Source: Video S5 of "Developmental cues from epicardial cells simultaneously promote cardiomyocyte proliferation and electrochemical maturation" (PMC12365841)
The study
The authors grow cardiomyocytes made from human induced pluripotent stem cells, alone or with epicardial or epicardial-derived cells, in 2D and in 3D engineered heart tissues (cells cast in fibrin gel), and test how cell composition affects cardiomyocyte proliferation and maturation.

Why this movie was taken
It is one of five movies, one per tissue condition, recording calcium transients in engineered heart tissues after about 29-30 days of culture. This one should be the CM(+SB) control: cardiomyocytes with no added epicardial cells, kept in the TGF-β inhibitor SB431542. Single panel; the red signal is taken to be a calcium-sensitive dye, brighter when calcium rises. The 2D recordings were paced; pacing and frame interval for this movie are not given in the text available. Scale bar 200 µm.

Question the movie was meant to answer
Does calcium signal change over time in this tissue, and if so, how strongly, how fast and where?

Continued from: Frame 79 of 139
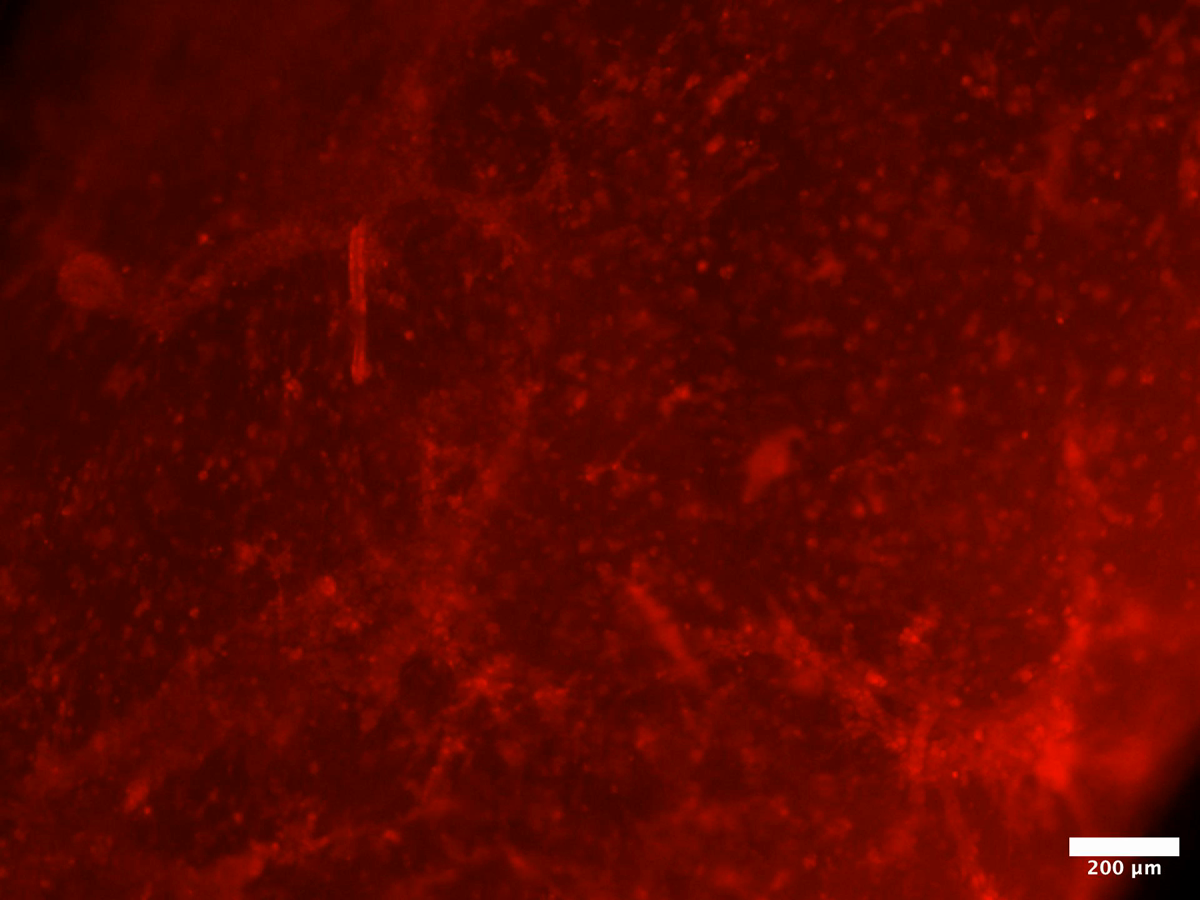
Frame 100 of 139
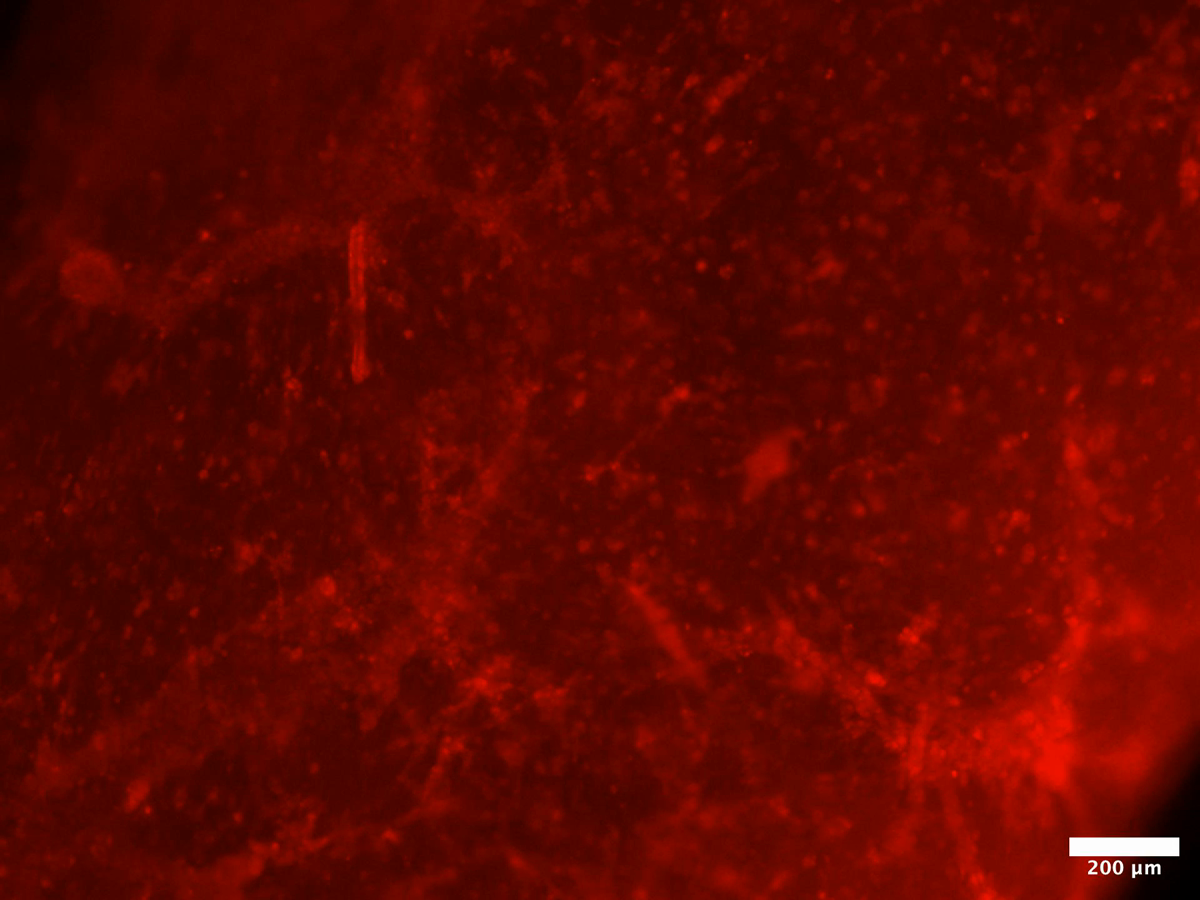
The cardiomyocytes have sustained the same beat since frame 79, with no visible fatigue, skipped beat or build-up of resting calcium. The cycle still takes about seven frames: calcium in the marginal band peaks two to three frames into the rise, falls to its low about four frames later, then climbs again within one frame. With so little pause at the low, I cannot tell whether SERCA and the sodium-calcium exchanger finish clearing calcium or the next release interrupts them. Dye buffering could also prolong the fall.

The upper-left margin reaches near-full displacement around the calcium peak, the centre and band about a frame later. The tissue stays largely pulled in while the dye dims, then recoils mostly in two steps. Lingering cross-bridges, slow calcium release from troponin C and the gel's viscoelasticity could each delay relaxation. The round cluster still travels roughly 40-45 µm. The interior again brightens mostly as a diffuse glow, so its active cells remain unidentified, and the unchanging interval remains what an external pacer would give.

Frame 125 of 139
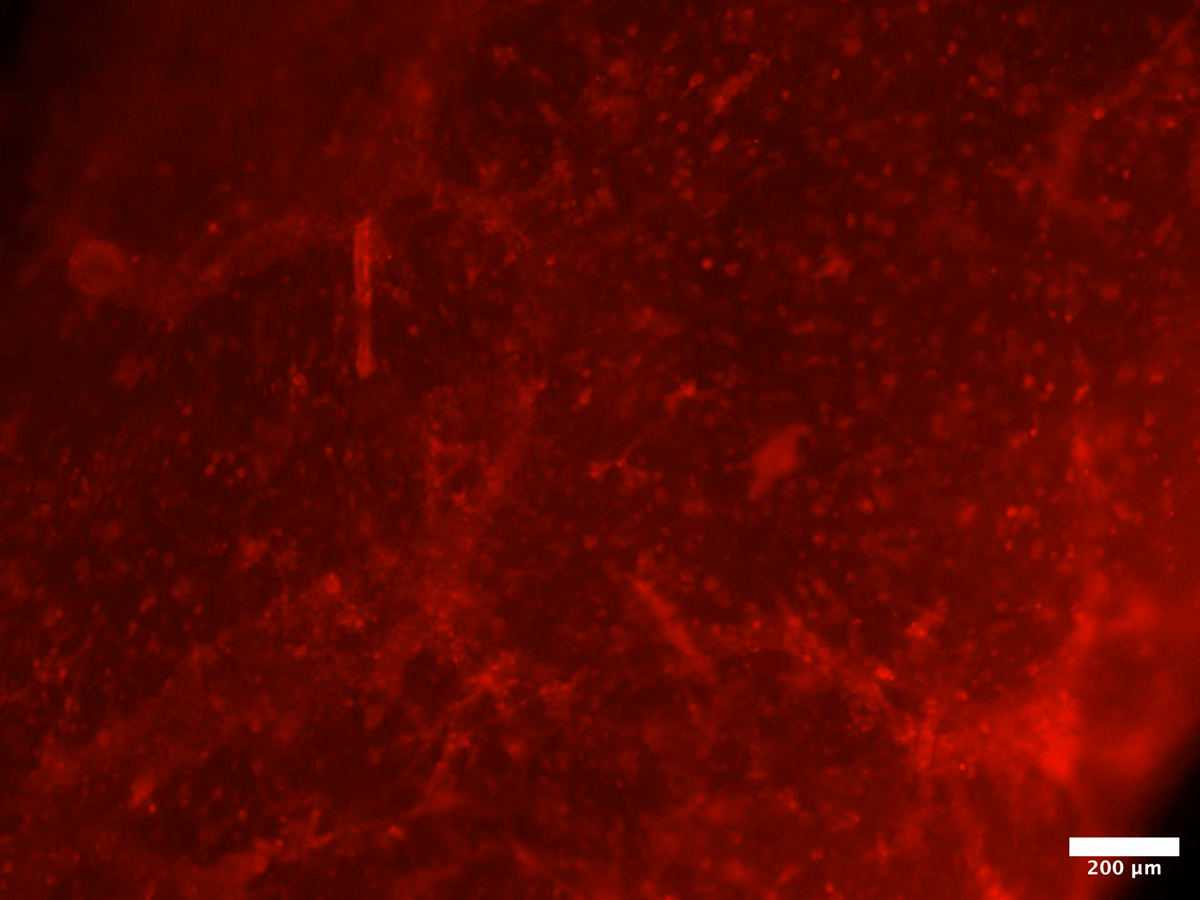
The cardiomyocytes are still cycling calcium at the same rate and strength. The seven-frame rhythm holds: the early part of the latest beat repeats the calcium level and tissue position of frame 100 three cycles later. With no visible decline in release or build-up at rest, the sarcoplasmic reticulum is probably reloading fully each beat, and dye bleaching is not prominent: peak signal has fallen by less than 1% since the start.

The marginal band's signal climbs over about three frames to a broad peak, then dims by about 12% within two, while the round cluster, after travelling about 45 µm, has recoiled only about a third of the way. The first part of that fall is brisk, but the rest is slower, and taken over many beats most of the rise takes about one and a half to two frames and most of the fall about two and a half. Release is therefore still somewhat faster than clearance. Other work finds that iPSC-derived cells without T-tubules let calcium spread inward from the membrane (PMC10060306), which would slow the rise, but this sampling is too coarse to show it. The interior still brightens mostly as a diffuse glow.

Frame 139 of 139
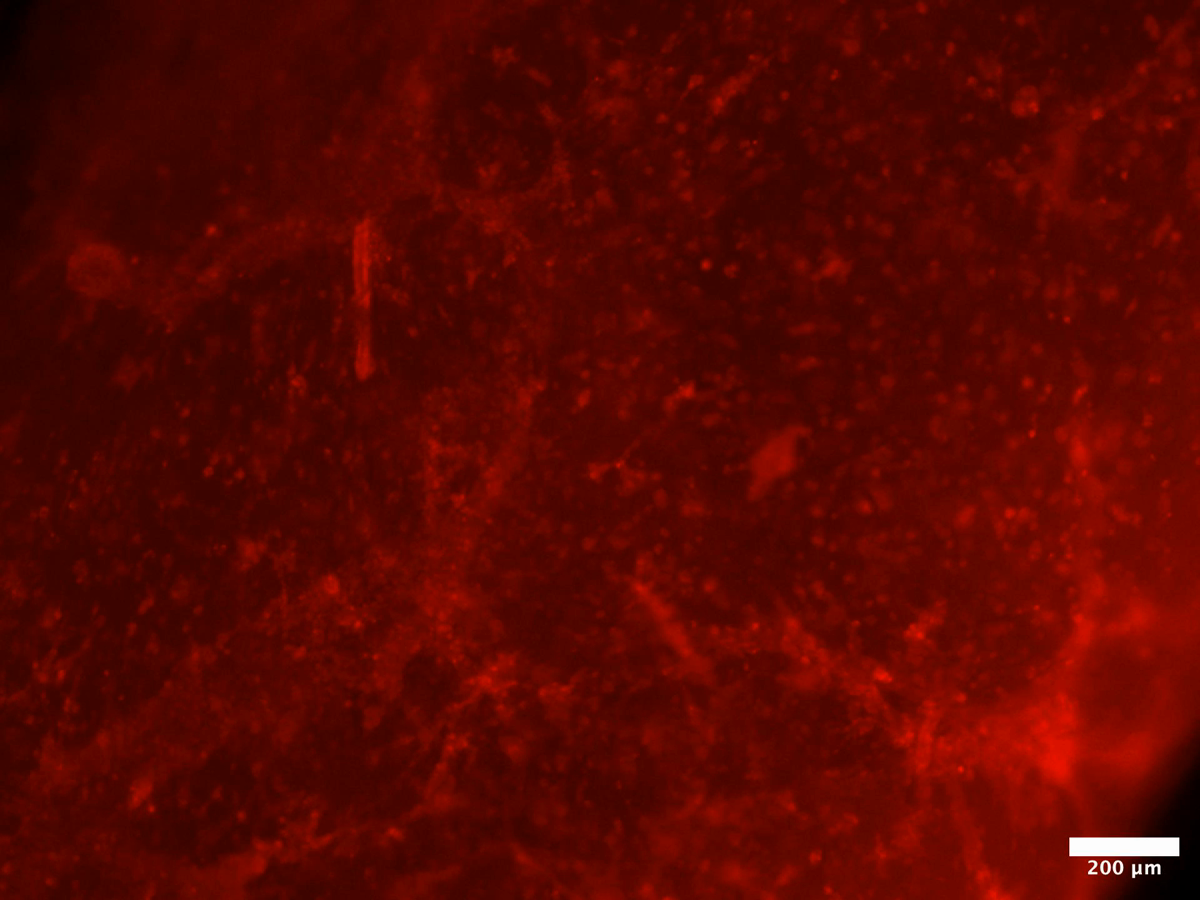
The cardiomyocytes complete two more beats and end the recording partway through relaxation, with no sign of failing calcium handling. In the last beat, calcium in the marginal band starts to rise as the round cluster finishes recoiling, peaks about three frames later, then falls while the cluster stays near full displacement. By the final frame calcium is most of the way down and the cluster has recoiled about 40% of its travel. Force again trails calcium, and the fall again takes longer than the rise.

The final frame is slightly dimmer than frame 125 and a little further into recoil. That fits a cycle just under seven frames better than weakening release, because the latest peak is as strong as before.

Overall, calcium rises and falls once per beat across the tissue. The gain is largest in absolute terms in the band, and largest for its own level at the upper-left margin, about 37% there against 25% in the band and 16% in the interior. Dye baseline and out-of-focus light make these apparent values. The true rate and the activity of most individual interior cells remain unresolved, and one movie cannot show what the absence of epicardial cells contributes.

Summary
This engineered heart tissue beats rhythmically, with each contraction following a tissue-wide calcium rise. In working cardiomyocytes, L-type channel entry triggers sarcoplasmic reticulum release, calcium activates the myofilaments, and SERCA and the sodium-calcium exchanger clear it. The movie shows only the dye signal and movement, not these molecules.

The first frames were ambiguous, but by frame 31 calcium had risen repeatedly ahead of contraction. About 20 beats occur over frames 1-139, one every 6.89 frames, with no skipped beat and less than 1% fall in peak signal. In each, calcium climbs over about three frames, displacement peaks about a frame later, and calcium falls over about four frames, starting while the tissue is still pulled in. The round cluster near the upper-left margin travels roughly 45 µm and returns, so strain is largely reversible. Stable signal and motion suggest balanced calcium release and reuptake. The other four tissues in the study, recorded with different cell mixes, share this interval to within 0.1%, so the tissues were very probably paced. Real times cannot be given because neither the pacing rate nor the frame interval is known.

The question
The movie largely answers it. Calcium signal clearly changes over time: it rises and falls once per beat throughout. From low to peak the gain is about 21% overall, 25-30% in the dense marginal band, about 37% around the round cluster at the opposite margin and about 16% in the interior. These are apparent values, since dye baseline and out-of-focus light are unknown. The band is brightest and gains most in absolute terms, but for its own level the upper-left margin responds more. Most of the rise (10 to 90%) takes about 1.5-2 frames and most of the fall about 2.5, so clearance is slower than release. All regions rise within a fraction of a frame of each other, too close to resolve a wave. The effect of lacking epicardial cells cannot be read from this tissue alone.

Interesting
1. Calcium has almost no resting plateau between beats. The paced rate may be high for these cells, clearance may be slow, as is plausible for immature iPSC-derived cardiomyocytes, or dye buffering could contribute. Confidence is high in the pattern, low in the cause. Faster imaging at several pacing rates, with SERCA inhibition, would test this.

2. The two margins appear to do most of the pulling. Tissue at the upper-left margin and around the band compacts by roughly 5-10% in area at each beat, while the middle is stretched by 1-3%, and these margins also show the largest relative calcium gains. Few bright spots flash distinctly in step with their surroundings, about one in ten in the interior against roughly one in four at the margins. Many interior cells may therefore be passengers, such as non-myocytes or damaged cells, though out-of-focus light could hide weak flashes. Confidence is high in the uneven strain, low in passive cells. Recording calcium under blebbistatin, with troponin T and viability staining, would separate them.

3. The upper-left margin moves a little over half a frame before the centre and the band, although calcium rises at nearly the same time in all three. Local slack, stiffness or faster force development could explain it. Because pacing is likely, near-simultaneous calcium does not by itself show coupling through gap junctions. Recording without stimulation, fast optical mapping and a gap-junction blocker would test this.

